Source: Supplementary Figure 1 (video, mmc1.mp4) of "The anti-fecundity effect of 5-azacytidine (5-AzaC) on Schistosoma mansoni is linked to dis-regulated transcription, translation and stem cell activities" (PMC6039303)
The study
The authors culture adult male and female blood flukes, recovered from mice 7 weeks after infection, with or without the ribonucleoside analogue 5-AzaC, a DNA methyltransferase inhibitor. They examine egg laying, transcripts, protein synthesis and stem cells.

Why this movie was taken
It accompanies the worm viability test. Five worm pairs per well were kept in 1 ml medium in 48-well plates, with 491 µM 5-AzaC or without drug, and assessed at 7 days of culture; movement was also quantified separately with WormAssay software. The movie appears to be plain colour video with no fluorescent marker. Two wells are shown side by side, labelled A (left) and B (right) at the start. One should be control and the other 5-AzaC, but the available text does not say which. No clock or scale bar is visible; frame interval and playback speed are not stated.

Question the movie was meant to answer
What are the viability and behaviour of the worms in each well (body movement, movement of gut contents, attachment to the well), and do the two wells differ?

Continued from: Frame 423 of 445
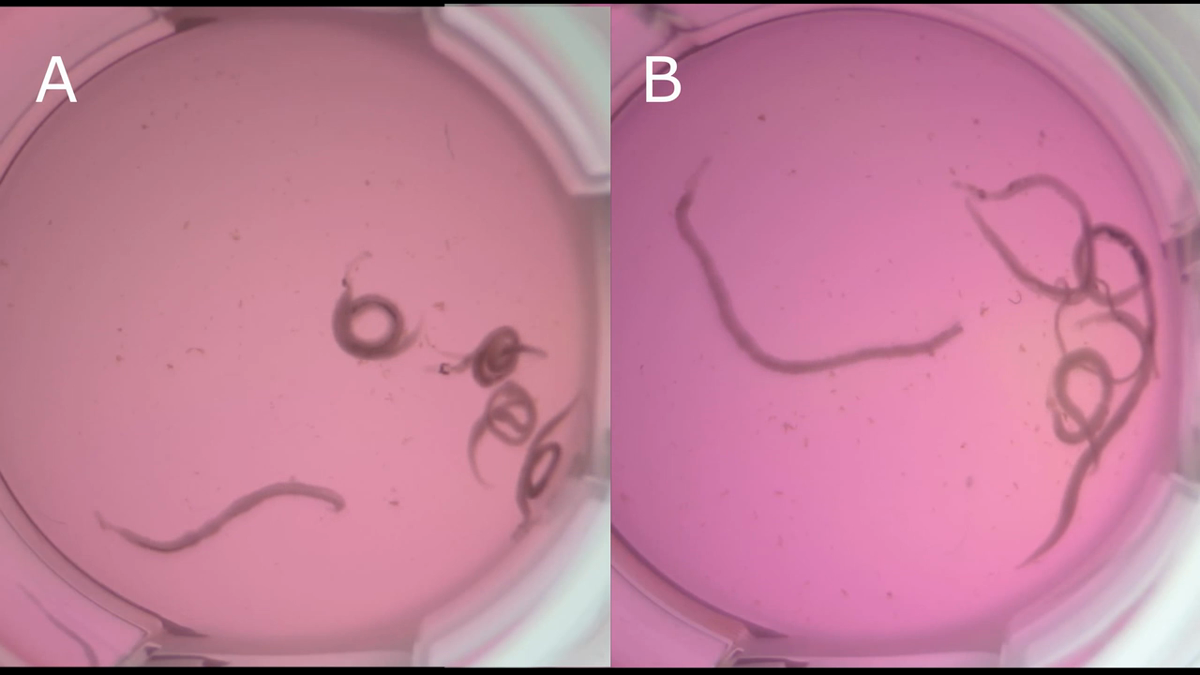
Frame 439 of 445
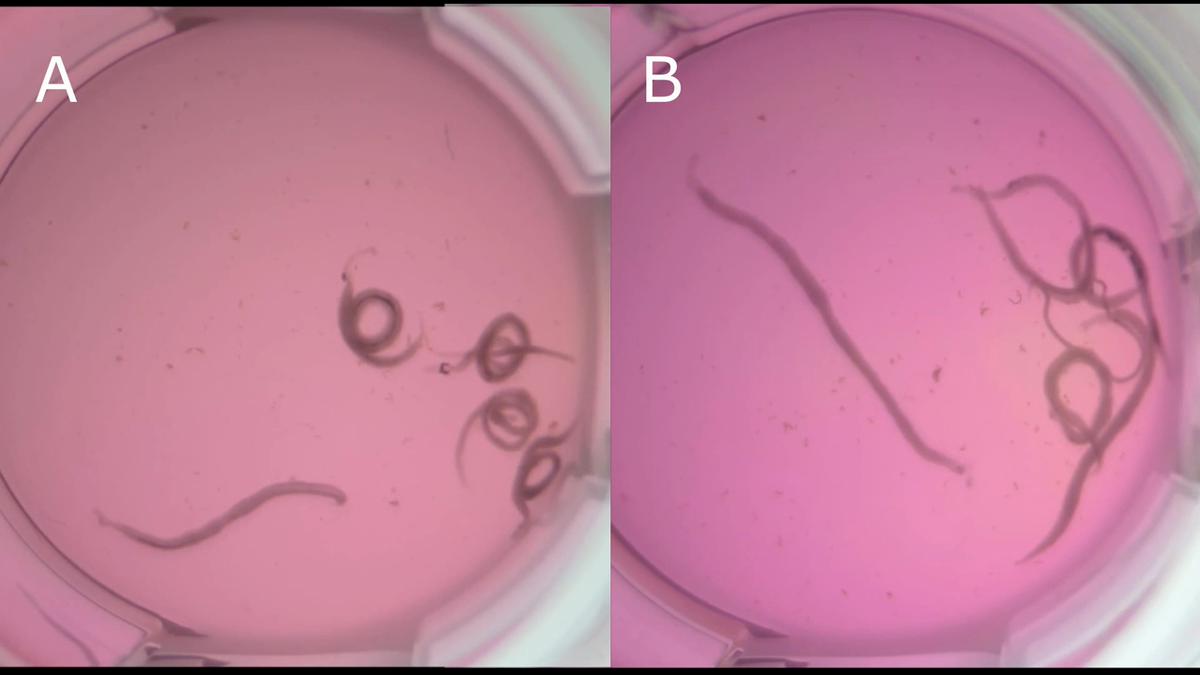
B's free worm unfolds almost its full length, releasing the L-shaped bend and becoming nearly straight. The hind limb sweeps quickly at first, then slows as the corner flattens, probably because inner-side longitudinal muscle relaxes while the opposite side shortens. Its tip re-emerges early as a slender hook, then gradually shortens and straightens into a blunt end, so the previous retraction was brief. The sweep carries the debris clump slightly, then leaves it behind, which supports passive contact. The front end unkinks near its original spot while the body pivots around it, strong though indirect evidence that the ventral sucker is holding. B's folded worm widens its ring.

In A, the folded worm opens its knot into a ring, the ringed worm separates its coils, and the lower wall worm pulls in its free limb late. The extended worm barely changes.

Both wells therefore contain motile worms near the movie's end. B's free worm moves over a wider range, but that does not identify the drug well.

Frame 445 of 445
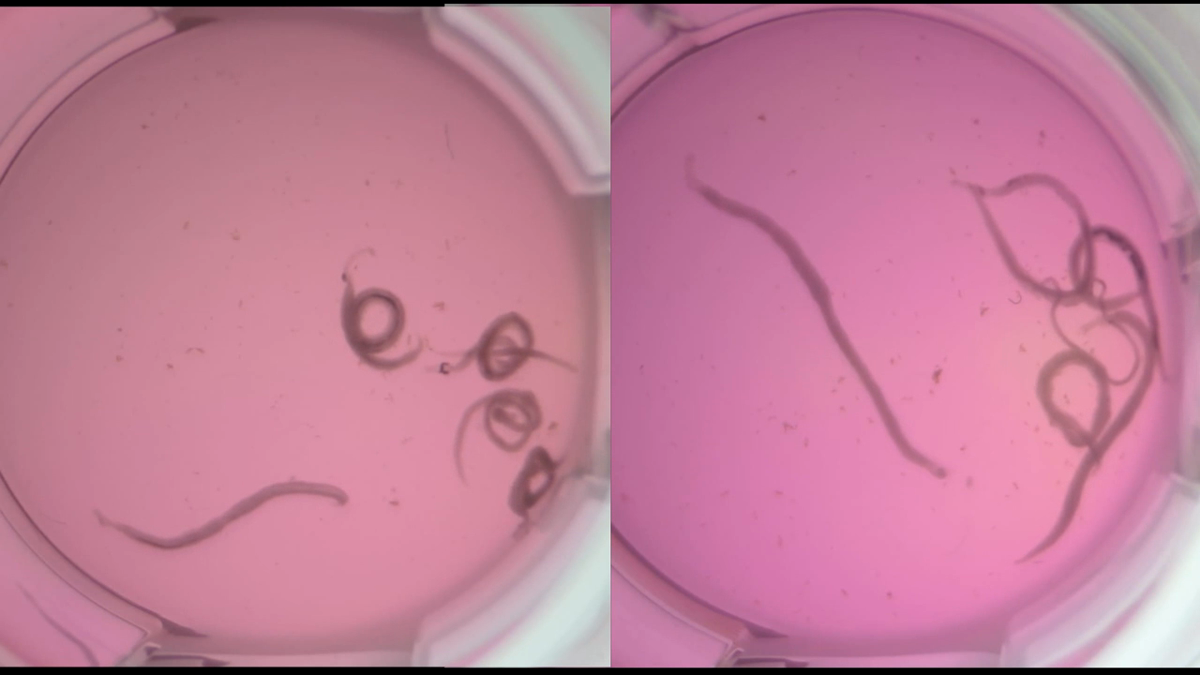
B's free worm finishes its unfolding by continuing the same sweep more gently. Its hind end swings steadily further from the debris clump and the trunk steepens, while the other end stays in place. The middle also looks slightly thicker, so longitudinal muscle there is probably shortening locally. The stationary end carries a pale, slender, angled neck with a small dark tip, as expected of a head in front of an attached ventral sucker. B's folded worm widens its ring slightly, and the slender body beside it changes its curve.

In A, the lower wall worm draws its free limb into a compact coil, and the others barely shift. The folded worm's sucker-like ring is still where it was at the start.

Worms in both wells are therefore alive and motile to the end, those in A mostly within compact coils and B's free worm over a wider range. Sucker attachment is probable in both wells, and gut contents probably moved in A's extended worm. The posture difference alone cannot reveal which well received 5-AzaC.

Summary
Adult schistosomes bend by shortening longitudinal muscle on one side and relaxing the other, while circular muscle probably lengthens and thins the body. The repeated reversal of bends suggests that neuromuscular control survived in both wells. Times are frame numbers, as there is no clock.

B's free worm pivoted about a nearly fixed, pale-necked front end and swept its thin hind end. That tip advanced and withdrew (frames 66–105 and 124–199), the body folded into a hairpin (about 338), reopened by 356, and unfolded almost straight by 445. B's folded worm broke into small curls around 174 and later unwound a long limb (338). The wall worms moved less, although one arched from about 78 and a tapered end met and left its neighbour's tip.

A's worms mostly tightened and loosened compact coils. One balled up by 124 and loosened by 174, another flicked a slender part by 264 and re-extended it by 294, and the extended worm slowly changed its S. A's coils were therefore not rigid, and neither well was paralysed.

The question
The movie answers this partly. Both wells contain living worms with active body movement to the end (compare 1, 105, 218, 338 and 445). Over 12 frames the worm outline changes by about 0.2 of its area in A and 0.3 in B, but the difference comes from B's free and folded worms (0.4–0.6); B's loop near the wall (under 0.2) is no more active than A. With one well each, this is not a measured difference in viability.

Attachment is probable in both wells. In A, the dark, sucker-like ring of the folded worm stays within a small fraction of a body width throughout while its limb swings, and the extended worm keeps one end still. In B, the free worm's body always passes within about half a body width of one point behind its neck. In other work, males in culture mostly stay attached by the ventral sucker while the hind tip sweeps (PMC4055629). A's ringed worm carries a similar ring but shifts it, so it was not attached for most of the movie.

Gut contents probably move in A's extended worm: a dark patch slides toward the still end between about 150 and 190 without any change in body width, though a female in the canal could look the same. In B's pigmented wall worm, only a slight redistribution is seen at about 325–400. The movie does not reveal which well received 5-AzaC.

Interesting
First, A's worms favour coiling from frame 1 to 445. In other work, untreated pairs rarely coil persistently, whereas inhibiting protein kinase C (PMC4055629) or raising cAMP with forskolin (PMC3542114) provokes coiling, so altered signalling is one explanation and chance another. I am confident of the posture but unsure of its cause. Blinded coil scoring across many wells, with sucker detachment and hind-tip speed, would test it.

Second, thin projections have different origins. Those on A's ringed worm and at one end of its folded worm are probably heads with ventral suckers, while the folded worm's other threads and the slender body crossing B's folded worm are probably females partly outside the canal. The roaming tip of B's free worm may be a male's tail, a female's tail or both. My confidence is moderate. Higher magnification, sex-specific labelling and pairing scores matched to egg counts would help.

Third, A's medium looks less alkaline than B's, if it contains a pH indicator. Schistosomes excrete lactate, so A might be more metabolically active or its buffering different. The pale plastic is close to neutral in both views, so camera balance alone may not explain it, but confidence stays low because medium changes could. Measuring pH, lactate and glucose, with worm-free wells as controls, would settle it.

